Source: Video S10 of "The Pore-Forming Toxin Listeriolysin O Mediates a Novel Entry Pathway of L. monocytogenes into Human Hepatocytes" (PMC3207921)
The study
The authors ask how listeriolysin O (LLO), a cholesterol-binding pore-forming toxin secreted by the bacterium Listeria monocytogenes, acts on the plasma membrane of cultured human hepatocytes (HepG2 line), and whether it plays a part in bacterial uptake. They use purified toxin, toxin-coated beads and engineered toxin variants.

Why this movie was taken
It belongs to a set of live movies of HepG2 cells given purified toxin, alone or with inhibitors. Here the toxin is 10 nM LLOpL, a variant with two added cysteines (G80C, S213C) forming a disulfide bond, designed to bind membranes and assemble into a ring-shaped prepore without making the final pore. Single-panel phase contrast, 100X objective, 37°C; no fluorescent marker. The label "+ LLOpl" is absent in the first frame and present in the last. The general methods state one image per 10 s for 40 min, with toxin added at 10 min, and playback accelerated 198 times; whether this 115-frame file follows that exactly is unsure. No clock or scale bar is visible in the first and last frames.

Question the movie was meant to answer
Does the appearance or behaviour of the cell surface change after LLOpL is added, and if so how, when and where?

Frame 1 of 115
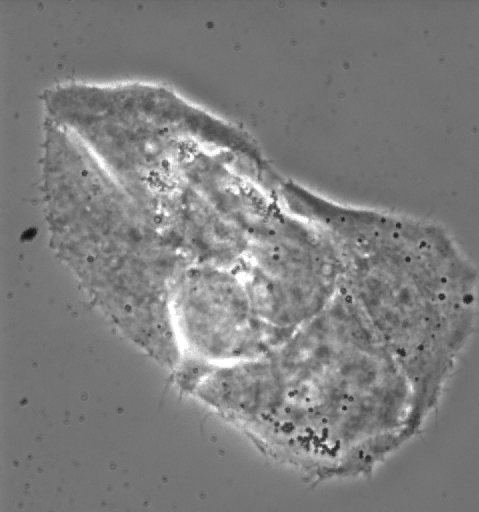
A small island of HepG2 hepatocytes sits spread on the substrate before any toxin, its cells joined along borders that show as phase-bright seams. The large rounded outlines inside the island are as wide as nuclei, so they are probably nuclei or the thick cytoplasm over them rather than rounded cells. These liver-derived cells keep a cholesterol-rich plasma membrane over a cortical actin network, and that pairing sets the shape of the surface: flat margins where actin pushes outward, fine spikes where it bundles. Here the free margins are thin and smooth to gently scalloped, with short filopodia or retraction fibres. The cytoplasm is granular, and the dark, round, refractile granules, some clustered, are probably lipid droplets, which HepG2 cells commonly store, though lysosomes or other dense vesicles can't be excluded in phase contrast. I see no blebs, swelling or cleared cytoplasm, so the cells look intact and adherent, although one frame can't show how active their edges are.

The experiment will test whether toxin assembly alone alters this surface. LLO normally binds cholesterol, oligomerises into a ring, then inserts a β-barrel pore that lets ions, including calcium, cross the membrane. LLOpL's disulfide is designed to stop it at the prepore. Any surface response would then point to binding or clustering, unless some toxin still forms pores. The useful baseline is therefore the quiet margins and sharp intercellular borders.

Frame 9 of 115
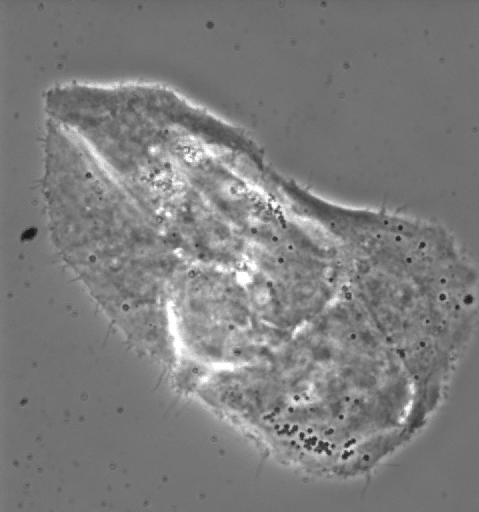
The cells are still in baseline, since no toxin label has appeared, and they show how much a healthy hepatocyte surface moves by itself. Filopodia or retraction fibres turn over around the free edge: fine spikes appear along the upper margin of the right-hand cell, while the ragged lower edge becomes smoother. This probably reflects ordinary actin assembly and retraction, because the overall outline barely shifts and no broad ruffles or blebs form.

Inside, the dark granules rearrange. The large cluster near the lower margin loosens into a more strung-out row, and scattered granules change neighbours, consistent with motor-driven transport along microtubules plus local jostling. A pale round body becomes distinct beside the bright central junction and persists; it could be a vacuole or endosome, or a structure entering focus. The intercellular seams hold, so later surface changes must exceed this spike turnover and granule traffic to be attributed to LLOpL.

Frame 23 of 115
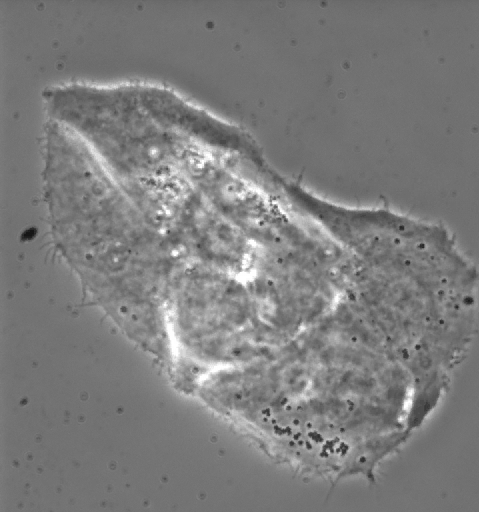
Still without toxin, the hepatocytes keep remodelling their edges, and more strongly than the earlier spike turnover suggested. The lower margin draws in locally, leaving a concave edge between pointed tips with trailing fibres. This looks like cortical contraction against remaining adhesions, so those fibres are probably retraction fibres. Spikes also cluster on the left margin, while those beside the lower-left seam largely disappear, and a small ruffle-like patch grows at the far right edge. At the lower-right corner, a phase-dense wedge builds up beside the bright seam, probably a thickened or folded piece of lamella. Each change is local and the island's overall outline holds, so baseline includes patchy retraction, slight ruffling and local gathering of dense material.

At the central junction, the bright spot extends gradually into a short column and stays that way. HepG2 cells can form bile-canaliculus-like lumens between neighbours, so this may be a widening intercellular space, though a slight focus change could also brighten it. The nearby pale body becomes less round, making a stable spherical vacuole less likely. Granules keep reshuffling, with no blebs or swelling.

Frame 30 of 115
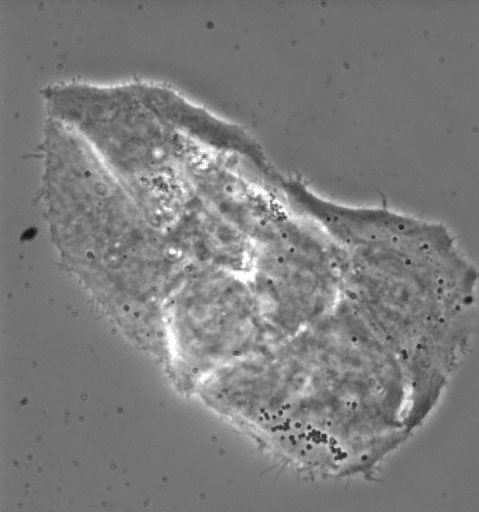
The hepatocytes are still untreated, as no toxin label has appeared, and their edges now show that the earlier local retraction is reversible. The notched lower margin fills out again, its pointed tip shortens and the long trailing fibre is lost, probably as actin-driven spreading regains ground and old adhesions release. On the left margin the cluster of spikes disappears while new ones form higher up, and one spike on the right-hand cell's upper edge persists, so individual protrusions have very different lifetimes. The small ruffle-like patch at the far right loses its brightness, leaving a fringed edge, while the dense wedge at the lower-right corner remains.

At the central junction, the bright column gains a sideways arm along the rounded, probably nuclear, body below it, and that body's upper-left outline becomes easier to trace, while the lower-left seam's side branch thins. Thickness over the nuclei or along shared borders is probably shifting; a widening lumen remains possible but unproven. Granules keep moving, and no blebs form.

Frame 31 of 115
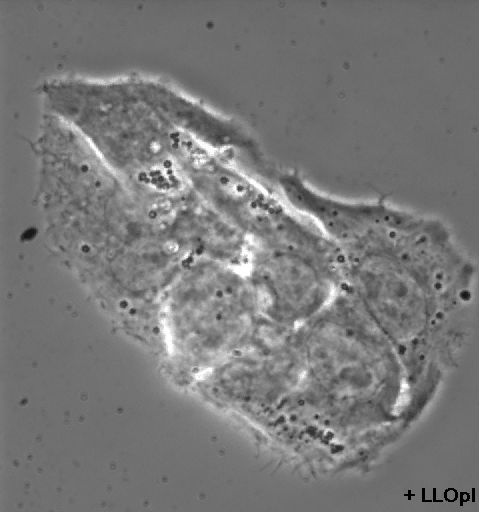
LLOpL is now present, but the hepatocytes show no clear surface response yet. The free margins keep nearly the same outline, the spike on the right-hand cell's upper edge persists and now looks forked, and there are no blebs or swelling. On the left margin, spikes give way to a longer, branched fibre beside a finely textured edge. The fibre is within baseline spike turnover, and the texture appears in one step with a focus change, so it isn't good evidence of membrane folding.

Many internal structures sharpen at once across the island, including nuclear envelopes, nucleoli and granules, and the whole island shifts as a unit. That points to a disturbance at toxin addition rather than a cellular response, so granules appearing in new places can't be read as transport. The newly visible nuclei, at least four, show that the rounded bodies around the central junction are most likely nuclei. The bright central junction persists. Toxin binding itself is invisible here, and because this focus differs from baseline, frame 30 is the safer reference for later surface changes.

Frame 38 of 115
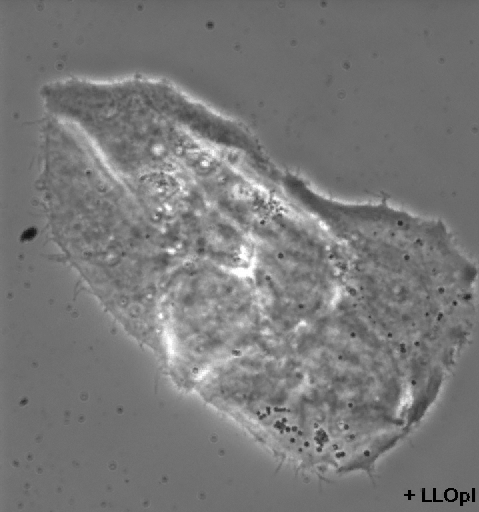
The hepatocytes stay spread and intact in the first frames with LLOpL, and their free edges keep exchanging spikes at about the baseline number. Along the left and lower-left margin, a clean edge carries scattered filopodia or retraction fibres, some long, but roughly as many protrusions cross the edge as in the last frames before toxin. At the lower-right margin, a phase-dense strip becomes more continuous and ends in a pointed tip, probably a small fold or thickened lamella. Actin reorganisation after toxin binding could produce this, but baseline edges also made spikes, small ruffles and a dense wedge at this corner, so a toxin effect isn't established.

Focus moves again, partly returning and then drifting, which blurs nuclei and granules and may sharpen spikes near the substrate, so the fading granule clusters can't be read as lipid loss or dispersal. The central junction persists, and no blebs or swelling suggest gross pore damage, though limited pore formation can't be excluded.

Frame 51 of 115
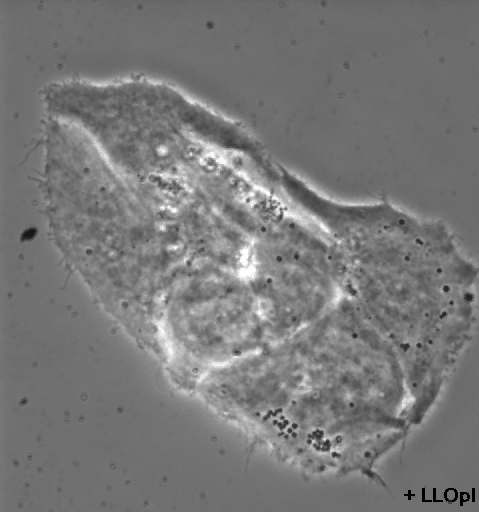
The hepatocytes remain spread and intact with LLOpL, but their surface activity is becoming concentrated at the lower-right margin. There the continuous phase-dense strip breaks up: its lower stretch thins and the edge draws in between two points, one carrying a dark, spiky tuft and the other a long fibre. Local contraction against remaining adhesions, with membrane or actin gathering at the tips, would explain this. The tuft is denser than the baseline spikes, yet similar notching occurred before toxin, so a response to LLOpL is possible but not established. The left margin still carries long, changing fibres, without a clear net gain.

Inside the island, the central bright junction gradually loses its side arm and becomes a compact column, while the seam above the lower cell becomes nearly continuous. The cells may be rounding against each other or opening intercellular space, but granules sharpen too, so focus contributes. Still no blebs or swelling suggest gross pore damage.

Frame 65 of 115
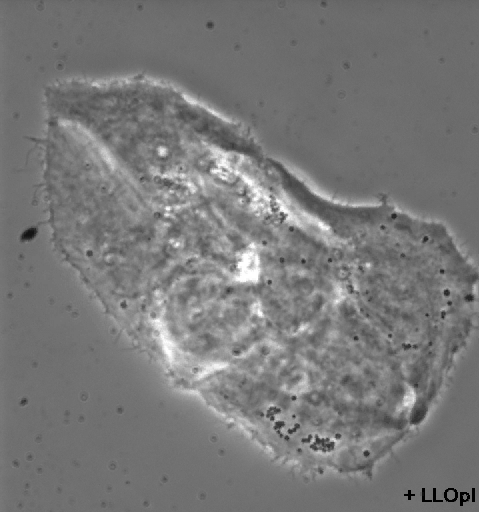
The hepatocytes stay adherent about two-fifths of the way through the toxin exposure, and their edges relax in one place while gathering in others. The notched lower margin fills out and its dense tuft shrinks to a short point, so that retraction was reversible, as before toxin, which weakens it as evidence for an LLOpL effect. The right-hand cell's persistent upper spike becomes a small branched tuft, and the upper margin roughens with short projections. The phase-dense wedge at the lower-right corner, already present before toxin, shortens and darkens into a compact knob. These are probably actin-supported folds or spikes. Toxin could have promoted the compaction, but the knob has a baseline precursor and all these changes remain small and local.

Inside, the central junction broadens from a column into a block, while the seam above the lower cell gradually breaks up, reversing its earlier continuity. Neighbouring cells may be widening a lumen-like space while flattening elsewhere, though a focus change could fade the seam. No blebs, swelling or cleared cytoplasm suggest gross pore damage.

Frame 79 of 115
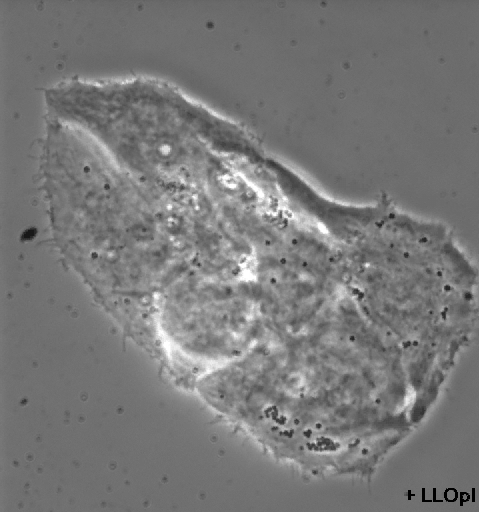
The hepatocytes remain spread and intact under LLOpL, and their free edges are trading long fibres for short ones rather than growing more protrusions. Along the left and lower margins, the few long fibres largely give way to short filopodia or retraction fibres, while the number of spikes at the edge stays close to baseline. The right margin becomes more ragged, and the upper tuft and lower-right knob persist. Inside the lower cell, a phase-dense band leading to that knob darkens, probably as thicker cytoplasm or a bundled cytoskeletal strand. Local actin remodelling would explain these changes without a toxin effect, and there is still no broad ruffling or blebbing.

The central junction reverses its earlier broadening, shrinking gradually from a block to a small tapered patch as granules gather along its left side. A lumen-like space could be narrowing, since bile canaliculi open and close spontaneously every 20-30 min in cultured HepaRG hepatocytes [PMC4867683], so the widening I suggested was at most temporary. Meanwhile the seam around the lower-left rounded, probably nuclear, body brightens into a more continuous crescent, which may mean thickening there, although focus may contribute to both changes.

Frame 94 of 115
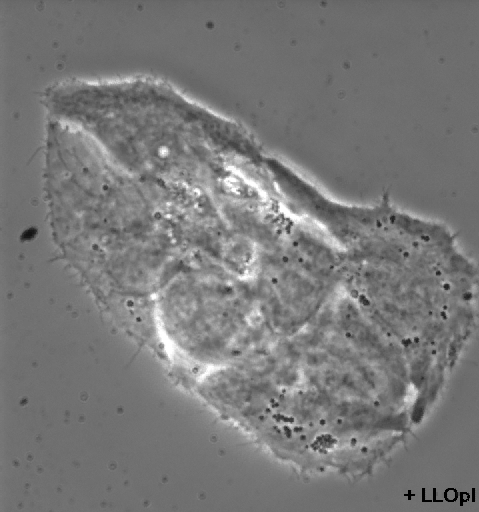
The hepatocytes still maintain their attachment and shape under LLOpL, and their edges keep exchanging spikes rather than building toward ruffling. The upper tuft on the right-hand cell thins into a longer spike with side projections. The lower-right knob draws out slightly into a dense rod beside a fan of short fibres, and the ragged right margin becomes smoother, while a dense patch higher on that margin darkens and then fades. The short-spiked left and lower margins persist, so continued actin remodelling is plausible, but the right margin's reversals argue against a steadily spreading response.

The central junction gradually thins to a bracket around a rounded, granule-bearing area, losing about half its bright extent. An intercellular space could be narrowing, or a vesicle-rich region moving against it. Meanwhile the outlines of the neighbouring rounded bodies sharpen, including a new smooth arc, probably as nuclear edges enter focus. In the lower cell, the dense band beside the rod darkens further, and one granule cluster loosens into strings while its neighbour compacts, consistent with continued transport. No blebs or swelling appear.

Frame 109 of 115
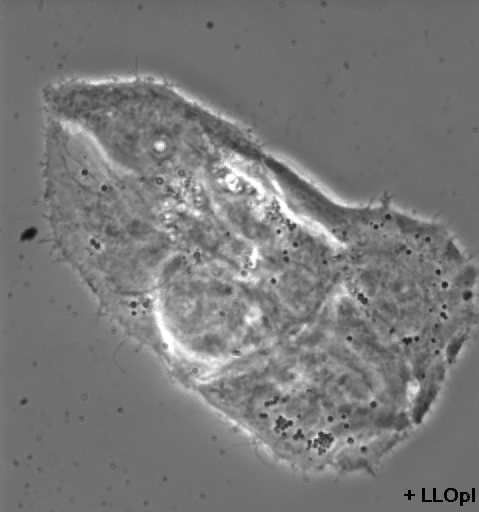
The hepatocytes remain attached and unswollen near the end of the recording, but the right-hand margin is gathering material again. Phase-dense patches sharpen along it over several frames, one of them where almost no dense material lay before toxin, and the lower-right rod lengthens by about half into a dense strip while the fan of fibres beside it is largely lost. These are probably small folds or thickened, actin-rich lamella, so the smoothing I used against a spreading response was temporary. They stay confined to the margin that made a ruffle-like patch and a dense wedge before toxin, so they suggest local remodelling rather than a clear LLOpL-triggered response. Elsewhere spikes still turn over, and part of the lower margin becomes smoother.

At the central junction, the bracket brightens late into a compact column beside small granules, within only a few frames. Such a quick change fits vesicle movement or focus better than a contracting lumen, so neither steady lumen opening nor closure is supported. In the lower cell, the strung-out granules regroup into a compact cluster, consistent with ongoing transport. The absence of blebs or cleared cytoplasm argues against gross pore damage, not against limited pore formation.

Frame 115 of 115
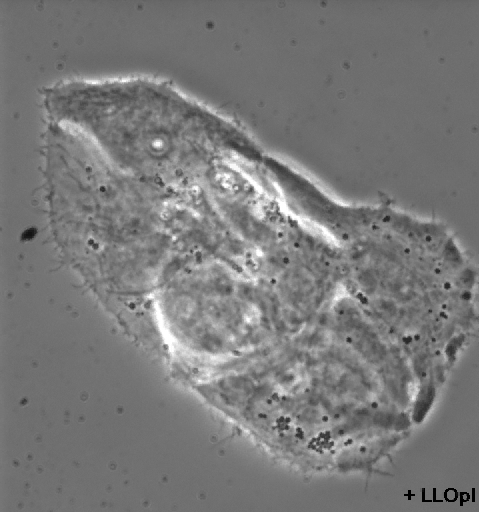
The hepatocytes end the recording attached and unswollen, still exchanging protrusions locally. Several longer spikes splay from the lower-right corner, short filopodia or retraction fibres remain on the left margin, and the fine curved fibre beside the lower-left edge is lost. The lower-right dense strip keeps its length and becomes spindle-shaped, while the patches higher on the right margin stay compact, probably as actin-rich folds or thickened lamella. At the central junction, the bright column gives way almost immediately to a patch of small granules or vesicles with a bright spot beside it.

Overall, LLOpL triggers no clear island-wide ruffling, blebbing or swelling. The margin moves no more after toxin than before it, and the spikes don't become more numerous. Active LLO at 0.5 or 1.2 nM, in the paper's companion movies of other HepG2 islands, makes edges ruffle and bulge, moving at least twice as much as before toxin. Binding of this variant alone therefore doesn't reproduce that response here, although right-edge folds leave a small local effect possible. Without a binding marker or calcium readout, the movie cannot show whether prepores assembled or a few pores formed.

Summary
HepG2 hepatocytes hold their shape by balancing actin-driven protrusion, cortical contraction and adhesion beneath a cholesterol-rich membrane, the surface that LLOpL binds. The movie has no clock. Toxin appears at frame 31, which matches the stated 10 min if frames are about 20 s apart, giving about 38 min in total.

Before toxin (frames 1–30, about 0–10 min), the cells already turned over spikes, notched and refilled their lower margin, made a small ruffle-like patch at the right edge and built a phase-dense wedge at the lower-right corner. After toxin, the lower margin drew in again around frame 51 (17 min) and recovered by frame 65 (21 min), when the wedge had compacted into a knob. Long fibres gave way to short ones by frame 79 (26 min), without more spikes overall. Phase-dense patches, probably folds or thickened lamella, gathered at the right margin by frames 109–115 (36–38 min). The cells stayed attached, without blebbing or swelling, while granules kept moving. Central junction changes reversed repeatedly and were probably affected by focus.

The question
The movie answers this largely in the negative. LLOpL causes no broad ruffling, blebbing, swelling or detachment during about 28 min of exposure (compare frames 30, 51, 79 and 115). Averaged along the margin, the edge sweeps about 1.3 pixels in ten frames before toxin and 1.1 after it, the number of spikes does not rise, and the spread area grows by only about 1%. In the paper's companion movies, the same edge measure rises about 2.6-fold with 0.5 nM active LLO and about fourfold with 1.2 nM, as edges ruffle and bulge, but barely rises when cytochalasin D accompanies LLO. This fits the idea that the strong, actin-dependent surface response needs pore formation rather than binding alone. The movie doesn't settle whether there is a smaller response: the right margin carries more and denser patches in frame 115 than in frame 30, but these are late, local and partly reversible, with a focus shift at frame 31. Each condition is one field of cells, and nothing here shows that LLOpL bound or formed prepores.

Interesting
1. Phase-dense patches form repeatedly along the right margin and end as compact bodies (frames 79 and 115). The lower-right body grew from a wedge present before toxin, while another patch lies where almost nothing dense was seen before frame 30. This edge may be a preferred site for actin-rich folding, perhaps independent of toxin. The recurrence is fairly sure, the actin content a guess. Image LifeAct with a membrane dye, with and without LLOpL, then add an actin inhibitor.

2. Dark granules in the lower cell split into two clusters by about frame 45, then string out and regroup near the same margin. Tethering or microtubule-based transport could keep them there. Regrouping is fairly sure despite focus changes; granule identity is uncertain. Stain for neutral lipid and lysosomes, and track granules during nocodazole treatment.

3. A bright round body in the upper-left cell persists throughout, drifting slightly but keeping nearly the same size (frames 1–115). It could be a long-lived vacuole or a large endosome. Persistence is fairly sure and there is no sign of steady enlargement; identity is a guess. Preload fluid-phase dextran, label endosomal membranes and take z-stacks, with a vehicle control.

